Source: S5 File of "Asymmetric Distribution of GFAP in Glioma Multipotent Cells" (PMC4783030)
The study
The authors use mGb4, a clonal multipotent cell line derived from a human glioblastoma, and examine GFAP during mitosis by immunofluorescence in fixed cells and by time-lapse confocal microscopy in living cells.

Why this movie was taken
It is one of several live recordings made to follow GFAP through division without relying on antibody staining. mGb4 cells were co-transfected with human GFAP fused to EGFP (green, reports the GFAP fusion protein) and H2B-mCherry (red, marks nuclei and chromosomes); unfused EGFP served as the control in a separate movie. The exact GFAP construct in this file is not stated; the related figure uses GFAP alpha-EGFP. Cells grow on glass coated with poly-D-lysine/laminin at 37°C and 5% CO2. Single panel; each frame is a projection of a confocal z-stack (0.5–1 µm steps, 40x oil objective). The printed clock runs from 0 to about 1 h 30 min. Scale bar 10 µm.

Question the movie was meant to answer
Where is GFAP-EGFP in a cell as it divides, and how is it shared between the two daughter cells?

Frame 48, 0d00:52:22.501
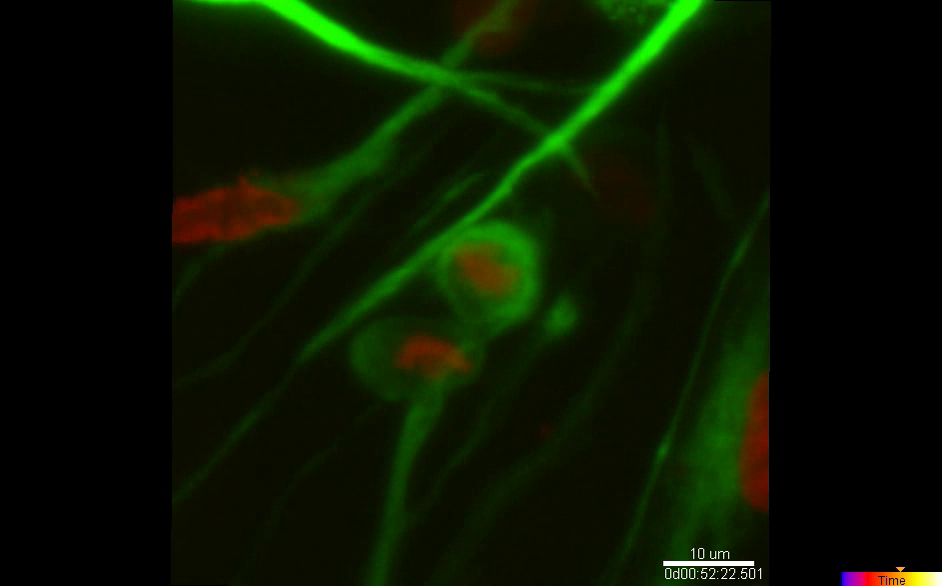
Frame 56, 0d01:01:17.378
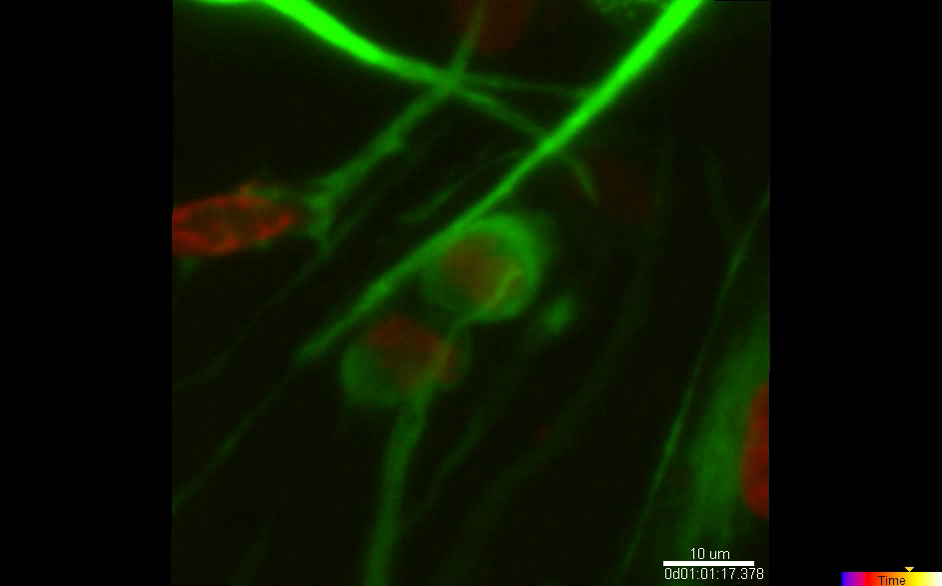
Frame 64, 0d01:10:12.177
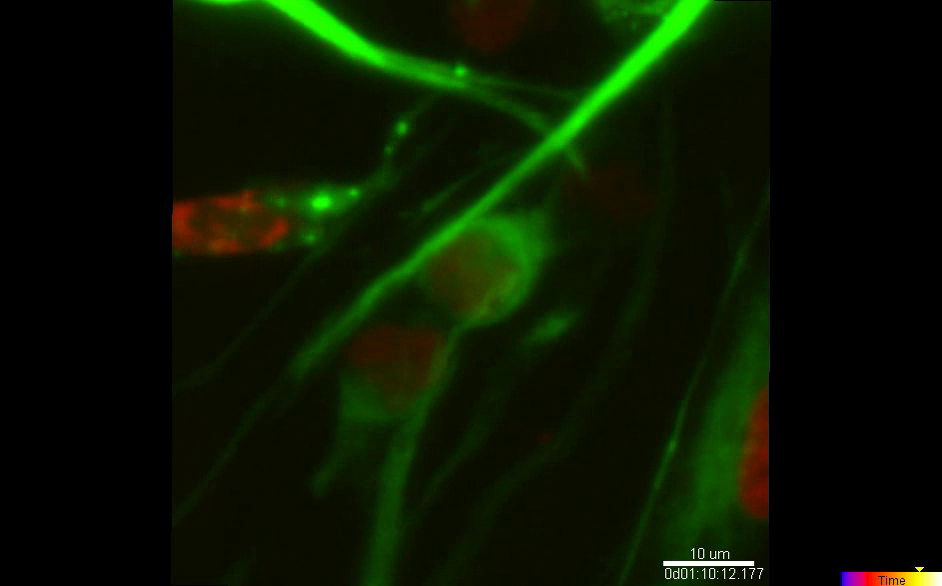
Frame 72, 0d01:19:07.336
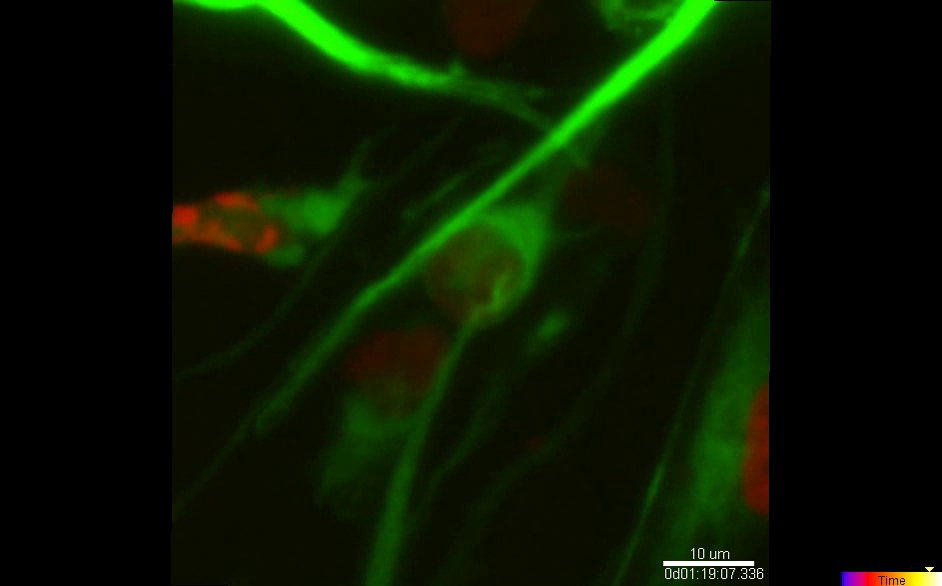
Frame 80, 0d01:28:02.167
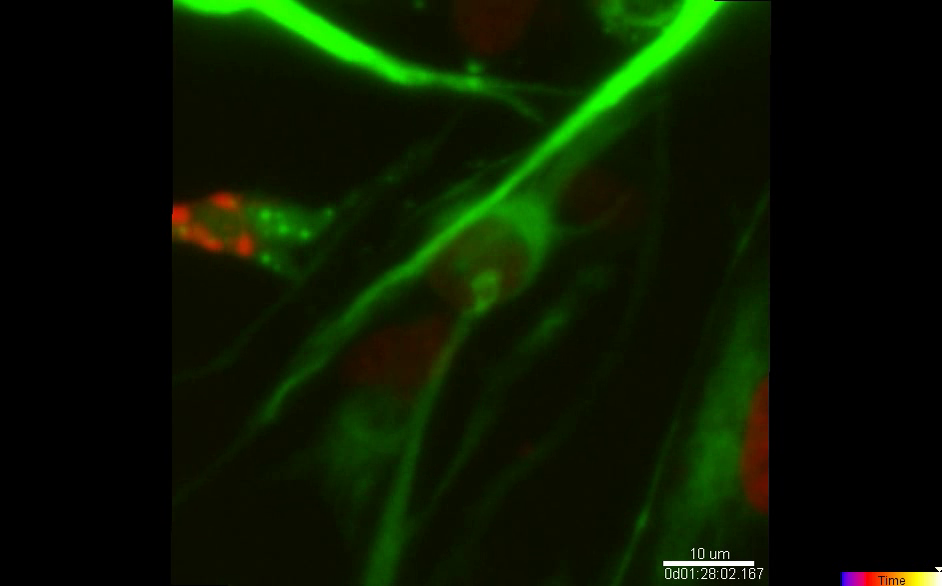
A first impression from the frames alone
A neighbour's GFAP passes through four states in about half an hour: bundle, beads, haze, puncta, all after its chromatin starts to clump. Seen: H2B-mCherry becomes uneven and brighter from about frame 44-48. The process narrows by frame 56, beads around frames 61-64, turns into a smooth haze by frames 68-72, and new GFAP puncta form in that haze by about frame 79. The chromatin ends as separate dense patches around the nuclear edge. A single fragmentation step would not give haze and then new puncta. The sequence suggests dissolution or cleavage followed by a second condensation or aggregation. Established: caspases can cleave GFAP, and mitotic kinases can disassemble it. Inference: apoptosis is favoured because the visible nucleus shrinks and the visible cell part does not round. An early chromosome-condensation state is not excluded. If it is entry into mitosis, this cell dismantles GFAP by a very different route from the dividing cell, which keeps a dense one-sided mass. Most of the cell lies outside the field.

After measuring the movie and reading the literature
A dying cell's GFAP beads, smooths, beads again
In one partly visible tumour cell that appears to be dying, the fluorescent GFAP cable breaks into bright beads, becomes a smooth mass beside the nucleus for about ten minutes, and then forms a second set of bright spots.

The tests that would settle this cannot be run here: no EGFP-only cell dies in the control movie opened, the z-planes are merged, and there is no death marker or FRAP. What follows is one partly visible cell.

At the left edge of the field, a GFAP-EGFP/H2B-mCherry cell changes while the central cell divides. For 40 frames its nucleus is even and its process holds a smooth cable. From frames 42-44 its chromatin gathers into separate blocks at the nuclear edge: H2B variation rises from about 0.10 to 0.43, while another nucleus stays at 0.12. Peripheral clumping without rounding or congression, with an emptying process, fits apoptosis; that is inference. Nuclear size is not clean support, because it rises and falls and the nucleus slides at the crop edge.

The GFAP sequence is in the pixels. The cable breaks into beads, with dots along the nuclear edge (frames 54-64). By frames 68-76 a smooth mass lies beside the nucleus. Weak spots are detectable at frame 76 and become strong by 78. Granularity is 0.148 at frame 62, 0.05 at 70-74 and 0.118 at 82; spots number 11, 1 and 11. Focus is an unlikely cause, since the same cell's chromatin keeps sharpening and another cell's GFAP texture is flat.

The nature of the smooth mass is unresolved. The process loses green as the cell body gains it, and mean cytoplasmic green does not change between beads and late puncta. Retraction and packing of unresolved fragments therefore explains the data about as well as dissolution. No spot was followed through the haze. Green over the nucleus rises from the first chromatin change, before the haze, and may be cytoplasm above it.

The sequence was seen in 0 of 5 other movies, none of which contains a comparable dying cell, so absence there is no test.

The source paper does not report it in the text searched, and the figures of the live experiments show mitotic cells only (Fig 3; S9). The nearest work opened shows caspase-6 cleavage giving an aggregating and a non-assembling GFAP fragment (PMC3833455), GFAP breakdown in apoptotic astroglia (PMC9409281), and rapid dispersal and re-condensation of vimentin, with dispersal of GFAP, under osmotic shock (PMC11257561). What is left as new is the live order and timing in one cell. I score it as a new case of known filament breakdown.

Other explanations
For the GFAP sequence:
1. Process beading and retraction, with GFAP packed into the soma as unresolved fragments, then vesicles or blebs giving late puncta: about 45%. For: process loses green as soma gains it. Against: dots also appear and vanish along the nuclear edge, away from the process. Not excluded.
2. Focus or projection change: 5%. Against: H2B patches in the same cell keep sharpening and the other cell's granularity is flat; frames are z-projections. Raw planes not seen.
3. Codec or repeated frames: under 5%. Against: beads and haze span several real time points.
For the cell state:
4. Non-apoptotic injury or phototoxic death: 10%. Not separable without markers.
5. Mitotic entry: 5%. Against: separate peripheral blocks, no congression or rounding in 45 min.
For the cause: caspase-6 cleavage is compatible, since one fragment aggregates and the other cannot assemble (PMC3833455), but which fragment would carry EGFP in this file is not stated. Ionic change is compatible with the speed of dispersal and condensation (PMC11257561), but neither swelling nor dilution was seen.

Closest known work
Nearest: PMC3833455 (Chen 2013, passages opened). Caspase-6 cuts GFAP at D225; N-GFAP aggregates, occasionally as small clumps on a diffuse background, and C-GFAP cannot assemble. Same protein and similar appearances; the passages read have no live order of beads, smooth mass and new puncta. What is left as new is only that order and its timing, in one cell.
PMC9409281 (passages opened): calpain and caspase breakdown of GFAP, degenerating processes in injured or apoptotic astroglia; immunocytochemistry after 16 h, no live sequence.
PMC6927689 (passages opened): pSer13-GFAP aggregation and caspase-6 cleavage in Alexander disease cells; no live death sequence in the passages read.
PMC11257561 (passages opened): live vimentin disperses in about 3 min of hypotonic stress and condenses into foci within seconds of recovery; GFAP also disassembles (STORM). Similar dissolve-then-condense behaviour, but imposed osmotic shock and not death.
PMC9664965 and PMC5043008: listed in searches, not opened.

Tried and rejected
Rejected: focus drift as the whole cause; repeated frames; mitotic entry. Thresholded nuclear area in a check failed at f62-64 (mask broke); the hull in a check replaced it but gives non-monotonic size, so my earlier use of nuclear shrinkage as evidence is withdrawn. Red bleed-through into green: green is about as high in red-poor as red-rich pixels for most frames, so it does not explain nuclear green; projection overlap is not excluded. The kymograph is contaminated by crossing bright processes beyond about 200 px. S4 puncta as a second case: they arrive as drifting bodies. S11 compact masses: no nuclear marker, so no test. Searches for live intermediate-filament breakdown in apoptosis found no such sequence, but the search covers only titles and abstracts.

